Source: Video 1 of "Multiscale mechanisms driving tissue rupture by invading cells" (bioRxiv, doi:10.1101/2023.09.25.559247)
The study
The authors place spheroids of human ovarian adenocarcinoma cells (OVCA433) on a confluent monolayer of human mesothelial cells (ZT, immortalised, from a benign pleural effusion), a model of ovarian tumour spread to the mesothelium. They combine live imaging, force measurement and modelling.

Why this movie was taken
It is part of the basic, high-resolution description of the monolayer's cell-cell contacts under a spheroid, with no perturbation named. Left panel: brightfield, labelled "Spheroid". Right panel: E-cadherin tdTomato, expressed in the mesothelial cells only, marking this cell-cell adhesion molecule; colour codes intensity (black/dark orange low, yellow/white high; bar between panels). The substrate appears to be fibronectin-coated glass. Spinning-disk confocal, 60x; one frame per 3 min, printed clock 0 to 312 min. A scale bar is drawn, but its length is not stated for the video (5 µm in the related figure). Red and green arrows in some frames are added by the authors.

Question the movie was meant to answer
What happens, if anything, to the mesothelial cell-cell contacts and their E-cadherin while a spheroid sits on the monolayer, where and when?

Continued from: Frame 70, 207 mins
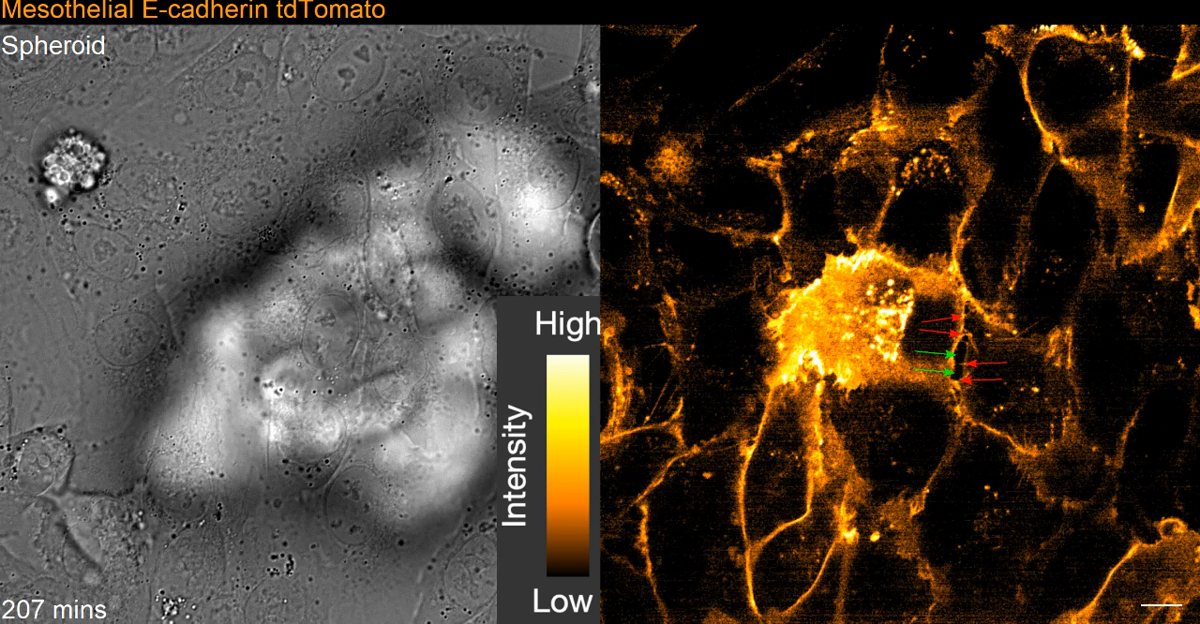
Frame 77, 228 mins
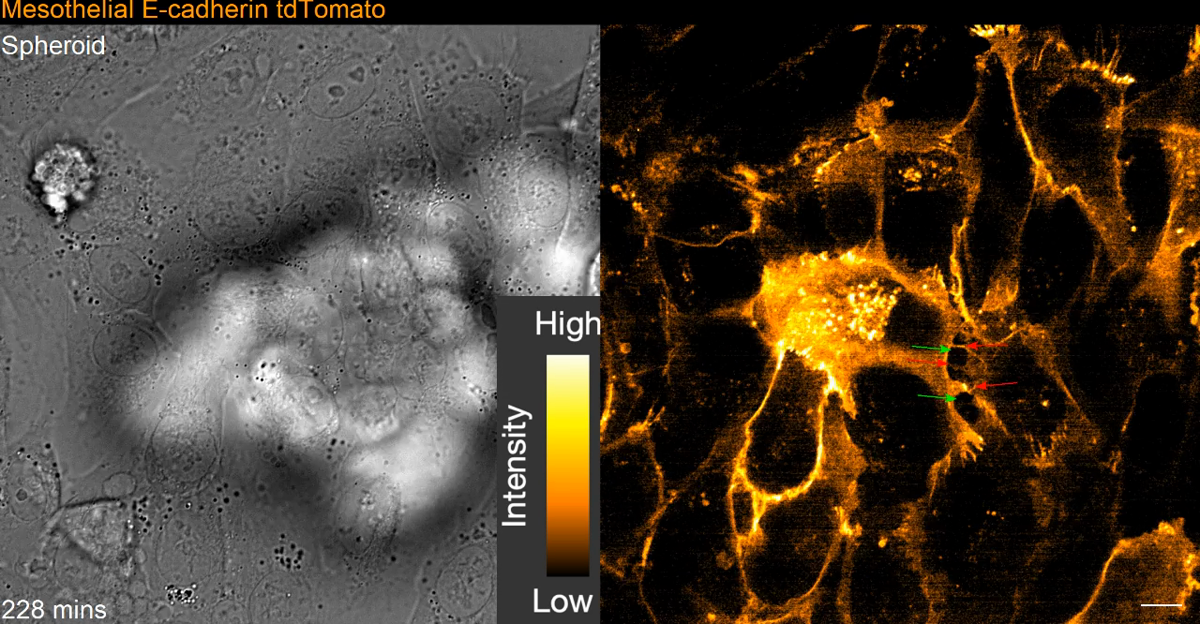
The brightest mesothelial cell's far junction is now perforating beneath the middle of the spheroid, confirming the separation suspected at 207 minutes and making a focus artefact an unlikely explanation. The slits widen within minutes, further openings appear along the contact, and by 222-225 minutes they form a row separated by thin E-cadherin bridges. By 228 some bridges have disappeared, leaving two prominent rounded holes. The authors' green arrows appear to mark openings and the red ones surviving links.

This pattern suggests stepwise rupture: as weak adhesions fail, load probably shifts to the remaining cadherin clusters, while cortical tension rounds the holes. In kidney epithelial sheets, raised contractility alone opens holes at intercellular junctions, and these merge without prior E-cadherin loss (PMC11525174). The holes are no darker than the interiors of weakly labelled cells, so it is the bridges and rounded edges that favour real gaps; unlabelled cell material could still fill them.

From 216 minutes, E-cadherin fans into fingers at the junction's lower corner, probably pulled contacts or retraction fibres. Near the earlier separation, a long cell outline shortens and its borders brighten, so contacts there remodel rather than uniformly dissolve. The spheroid's lower lobe keeps spreading outward, but no tumour cell visibly enters a hole.

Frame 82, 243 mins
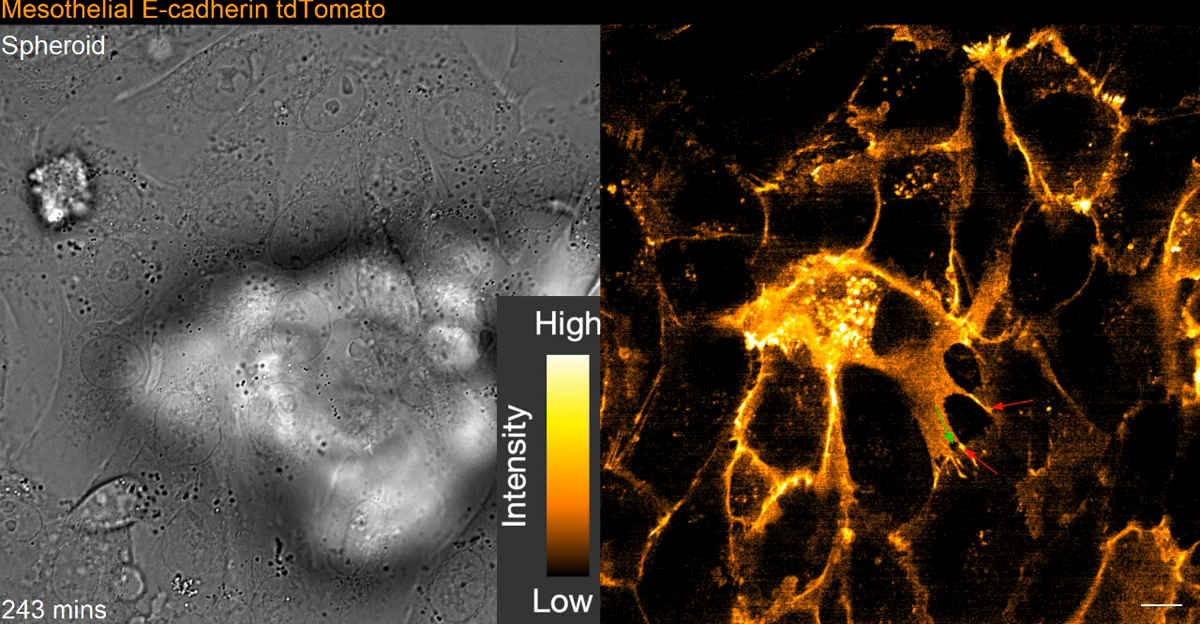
The brightest mesothelial cell and its far neighbour are separating further, but the rupture now concentrates into two large openings while its ends hold. The lower hole expands steadily. The cluster above it, still crossed by thin E-cadherin strands at 234-237 minutes, becomes one large hole as these give way. Between the two holes, a surviving contact stretches from a bright spot into a taut line, fitting the load-shifting idea: a strong cadherin link probably carries the force lost by its neighbours.

The tiny uppermost opening is gone by 243 minutes beneath a bright, continuous corner, so it probably resealed. New slits among the lower fingers, marked from 234 minutes, also become fewer, though focus could hide narrow ones.

The brightest cell's upper border sharpens into a smooth line ending at that corner, consistent with tension focusing there. Farther up, a diffuse flank condenses into a bright vertex by 237 minutes, so nearby contacts strengthen as this one fails. No tumour cell visibly enters the holes.

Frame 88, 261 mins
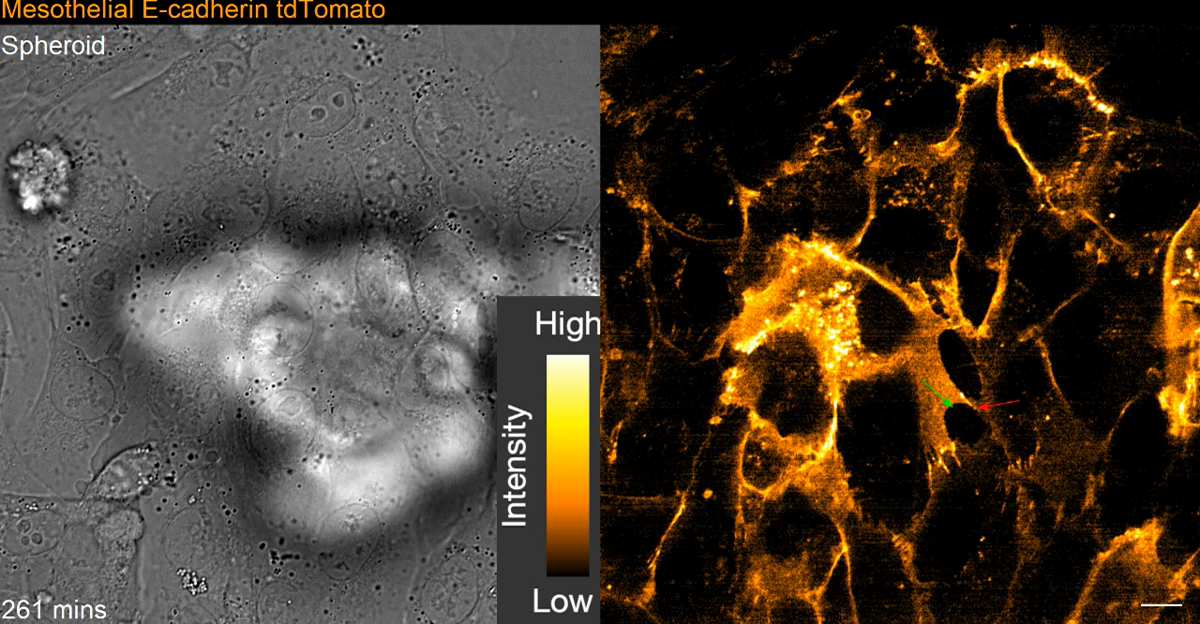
The brightest mesothelial cell and its far neighbour keep unzipping upward, while the lower part of the break partly closes and reopens. The strands in the upper hole are gone by about 249-255 minutes, and by 252-255 that hole has extended into the bright corner, where the V-shaped junction of the cells above pulls clear of the brightest cell's edge. The corner I described as holding therefore gave way, probably because it inherited load from the broken contacts. A new faint thread crosses the upper hole from 258 minutes, so links can also re-form or be redrawn across an opening.

The lower hole shrinks to little more than half its area by 255 minutes, then recovers most of it by 261 and rounds up. This favours a moving balance between retraction and membrane spreading over steady tearing, though unlabelled changes are invisible. The link between the holes persists throughout but shrinks to a short, narrow bridge. Slits among the lower fingers do not become a lasting gap, and the fingers shorten.

On the cell's opposite side, the toothed border condenses into an oblique band, and diffuse E-cadherin spreads around the cells below, suggesting continued membrane spreading or overlap. The spheroid's outer lobe shifts, but no tumour cell visibly occupies the holes, so opening apparently precedes any invasion here.

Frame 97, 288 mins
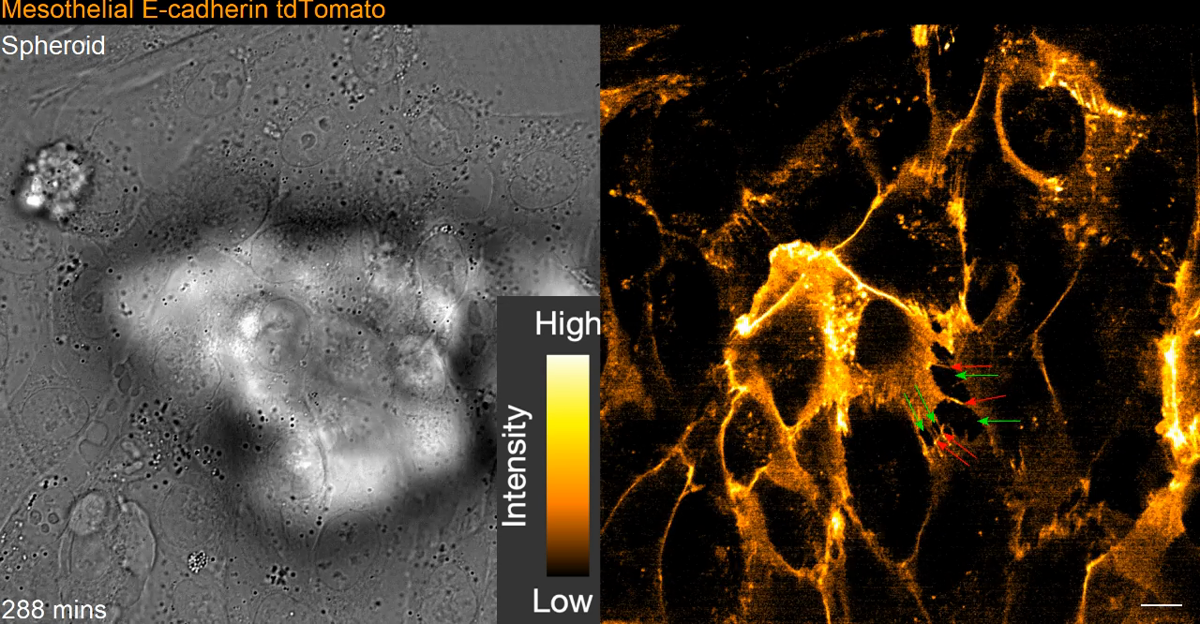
The brightest mesothelial cell and its far neighbour keep unzipping upward, but linkages still divide the opening, so separation is not simply progressive. Small openings perforate the bright upper corner from 264 minutes, and by 279-288 the upper gap is a chain of smaller, ragged holes crossed by E-cadherin strands. The gap's main hole shrinks meanwhile, suggesting that some contacts re-form or that membrane is drawn across. The bridge between the two main holes lengthens into a bright, taut line without breaking, strengthening the idea of a load-bearing cadherin cluster. Slits persist among the lower fingers from 270 minutes, so my reading that they were fading was premature.

The brightest cell's upper border stays taut, while its lower margin forms a perpendicular fringe, suggesting pulling. The cells beneath it turn diffuse signal into thin, continuous junctions, probably as overlap resolves. Well outside the spheroid, another arched contact pulls back into a curved edge with a ragged fringe, so remodelling is not confined beneath the tumour cells. No tumour cell visibly enters the holes.

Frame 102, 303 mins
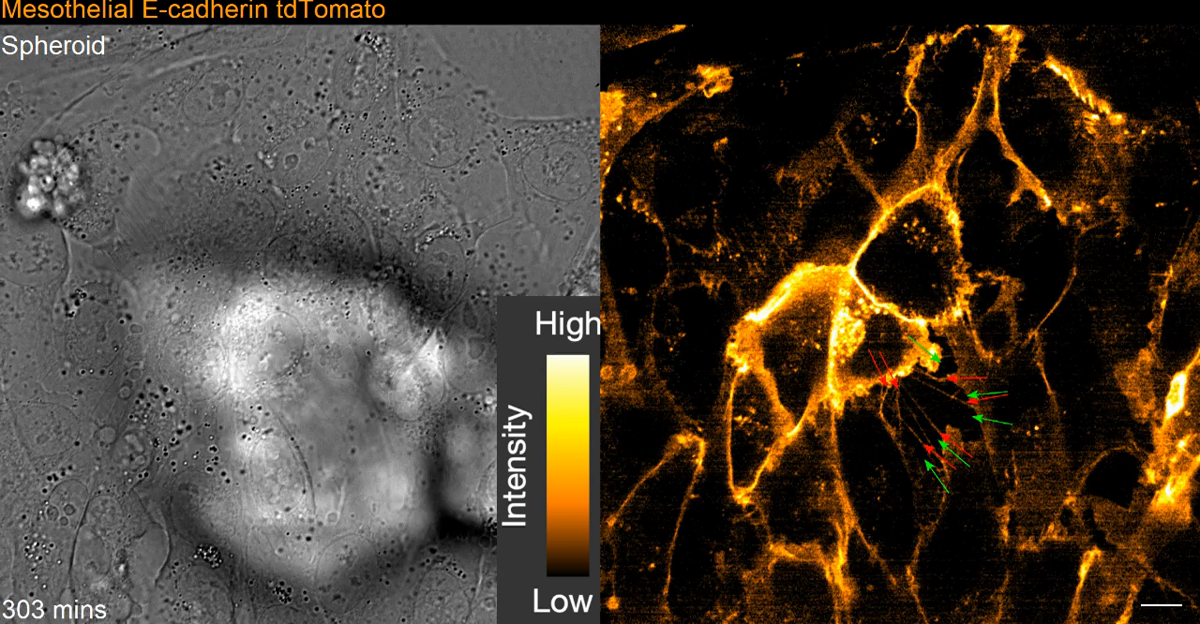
The brightest mesothelial cell finally recoils from its far neighbour, turning the chain of holes into one broad separation. Its margin is still spread at 291 minutes. By 294 it has snapped back toward the perinuclear puncta, leaving long, thin E-cadherin strands that radiate to the old attachment sites. Slow perforation followed by collapse within one frame interval suggests that the remaining adhesions failed together, releasing actomyosin tension, as in the earlier recoil. The bridge I judged load-bearing is now probably one of these retraction fibres, which still tether the cells at 303.

The retracted edge then thickens and becomes lobed, perhaps from blebbing or folded membrane. The cell above also contracts, its E-cadherin closing into a bright, rounded outline by 300, so shape change spreads to neighbours. Farther out, an arched contact opens into a branched strand.

The spheroid changes shape in the same 291-294 step, suggesting mechanical coupling, but the direction of cause is unclear. Unlabelled cells may still cover the vacated area, and no tumour cell visibly enters it.

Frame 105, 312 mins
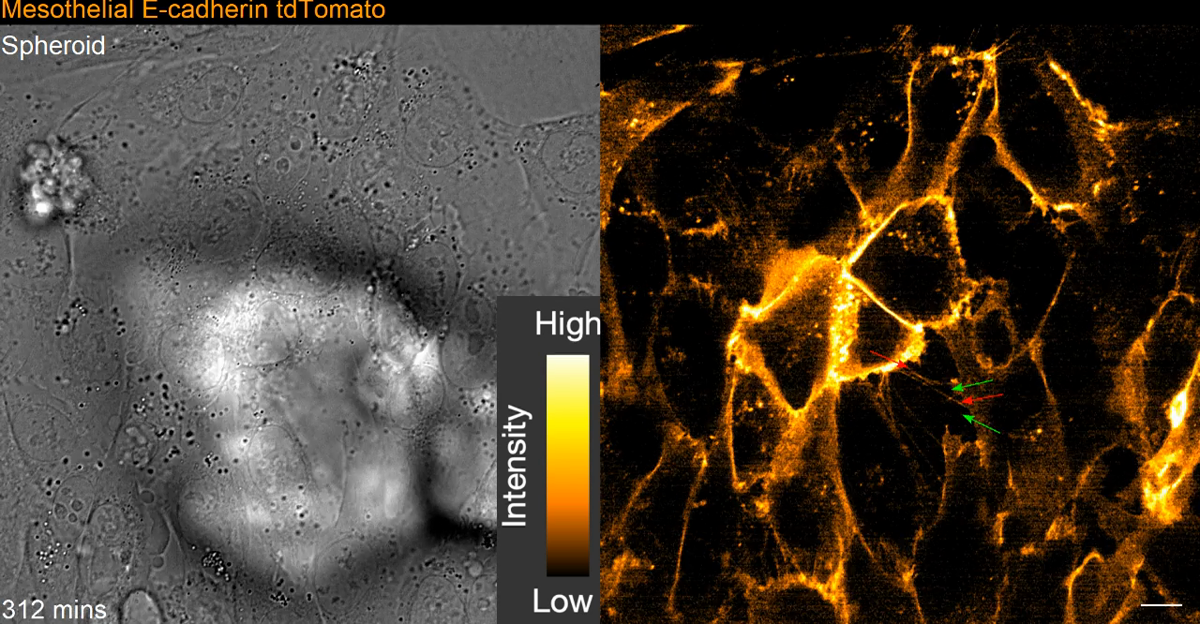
The brightest mesothelial cell settles into its retracted shape rather than re-forming the lost contact. Its lobed free edge becomes smoother and more compact by 309-312 minutes, fitting resorption of blebs or folded membrane. Its retraction fibres thin and several fade, though a few still carry E-cadherin across the separation. These remnants probably detach or are drawn in, but some may leave the focal plane.

The same cell keeps its attachment to the cell above, where a slightly kinked contact becomes a bright, straight line by 309, suggesting that tension now falls on surviving junctions. Its puncta spread along the opposite border; vesicle transport or cell compression could explain this. The adjoining cell extends a diffuse E-cadherin fringe beyond its upper border, probably a protruding or overlapping membrane sheet, while the elongated cell's lower tip loses its sharp outline.

The spheroid changes little, so this relaxation needs no large tumour movement. Overall, contacts under it perforate, rupture and recoil locally while others strengthen; tumour causation and actual invasion remain unproven.

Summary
Mesothelial cells join through E-cadherin linked to contractile actomyosin, so their contacts seal the sheet and also bear tension. Under the spheroid these contacts were mostly joined at 0 minutes, then remodelled continuously, with toothed edges becoming straight lines and sometimes reverting. The brightest cell's contact with an elongated neighbour straightened by about 105 minutes and split through merging slits at 108-120. The neighbour recoiled between 132 and 138, then partly respread. At 162-165 two cells outside the spheroid's edge contracted abruptly; one blebbed and shrank into a dense body, probably by apoptosis.

The brightest cell's far junction began to slit at 201 minutes and held rounded holes divided by E-cadherin bridges by 228. Some openings shrank, reopened or seemed to reseal, but the junction failed at 291-294, when the cell snapped back and left retraction fibres. Other contacts stayed taut to 312. Meanwhile, the spheroid changed from a lobed cluster of rounded cells into a single, less lobed mass, whose visible footprint did not clearly grow. The pattern fits stepwise adhesion failure under load, although force was not measured.

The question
Partly answered. Contacts under the spheroid do not dissolve uniformly. Particular junctions perforate, rupture and recoil (108-138 and 201-294 minutes), while others persist or sharpen. The clearest evidence is the slits at 201-207, the rounded holes at 228-243, the recoil at 294 and the remaining fibres at 312. E-cadherin is lost locally as contacts separate, stays on bridges and fibres, and shows no clear build-up in vesicles at the breaks. This resembles kidney epithelial sheets torn by their own contractility, where E-cadherin loss was not seen before cracks formed (PMC11525174). The movie does not establish tumour causation, because it has no spheroid-free control and remodelling also occurs outside the cluster. Unlabelled or weakly expressing cells could fill these gaps. A companion movie (Video 2), on Matrigel with GFP filling the mesothelial cells, supports real openings in the same model: there, dark clefts crossed by E-cadherin strands lack GFP. No tumour cell is seen entering the gaps here.

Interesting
1. Both major ruptures involve the brightest cell. High E-cadherin may not protect a contact whose partner, actin anchorage or load is limiting, or overexpression may alter it. Confidence is low, since this is one cell. Compare rupture rates across expression levels and with endogenously tagged E-cadherin.

2. The spheroid makes its largest frame-to-frame change of the movie in the same 291-294 minute step as the final recoil, but shows no such jump at the earlier recoil of 132-138. Coupling is therefore possible but not consistent; its direction is unknown and coincidence remains likely enough to keep confidence low. Image tumour and mesothelial actin at intervals of seconds, cut single junctions with a laser under the spheroid, and inhibit myosin separately in each cell type.

3. Holes can shrink and reopen before final failure: the lower one lost nearly half its area between 243 and 255 minutes, then regained most of it by 261. Rupture may therefore compete with repair. Confidence is moderate, because focus could alter apparent hole size. Image z-stacks with membrane and actin markers, then test whether blocking Arp2/3 prevents closure or lowering myosin activity favours it.

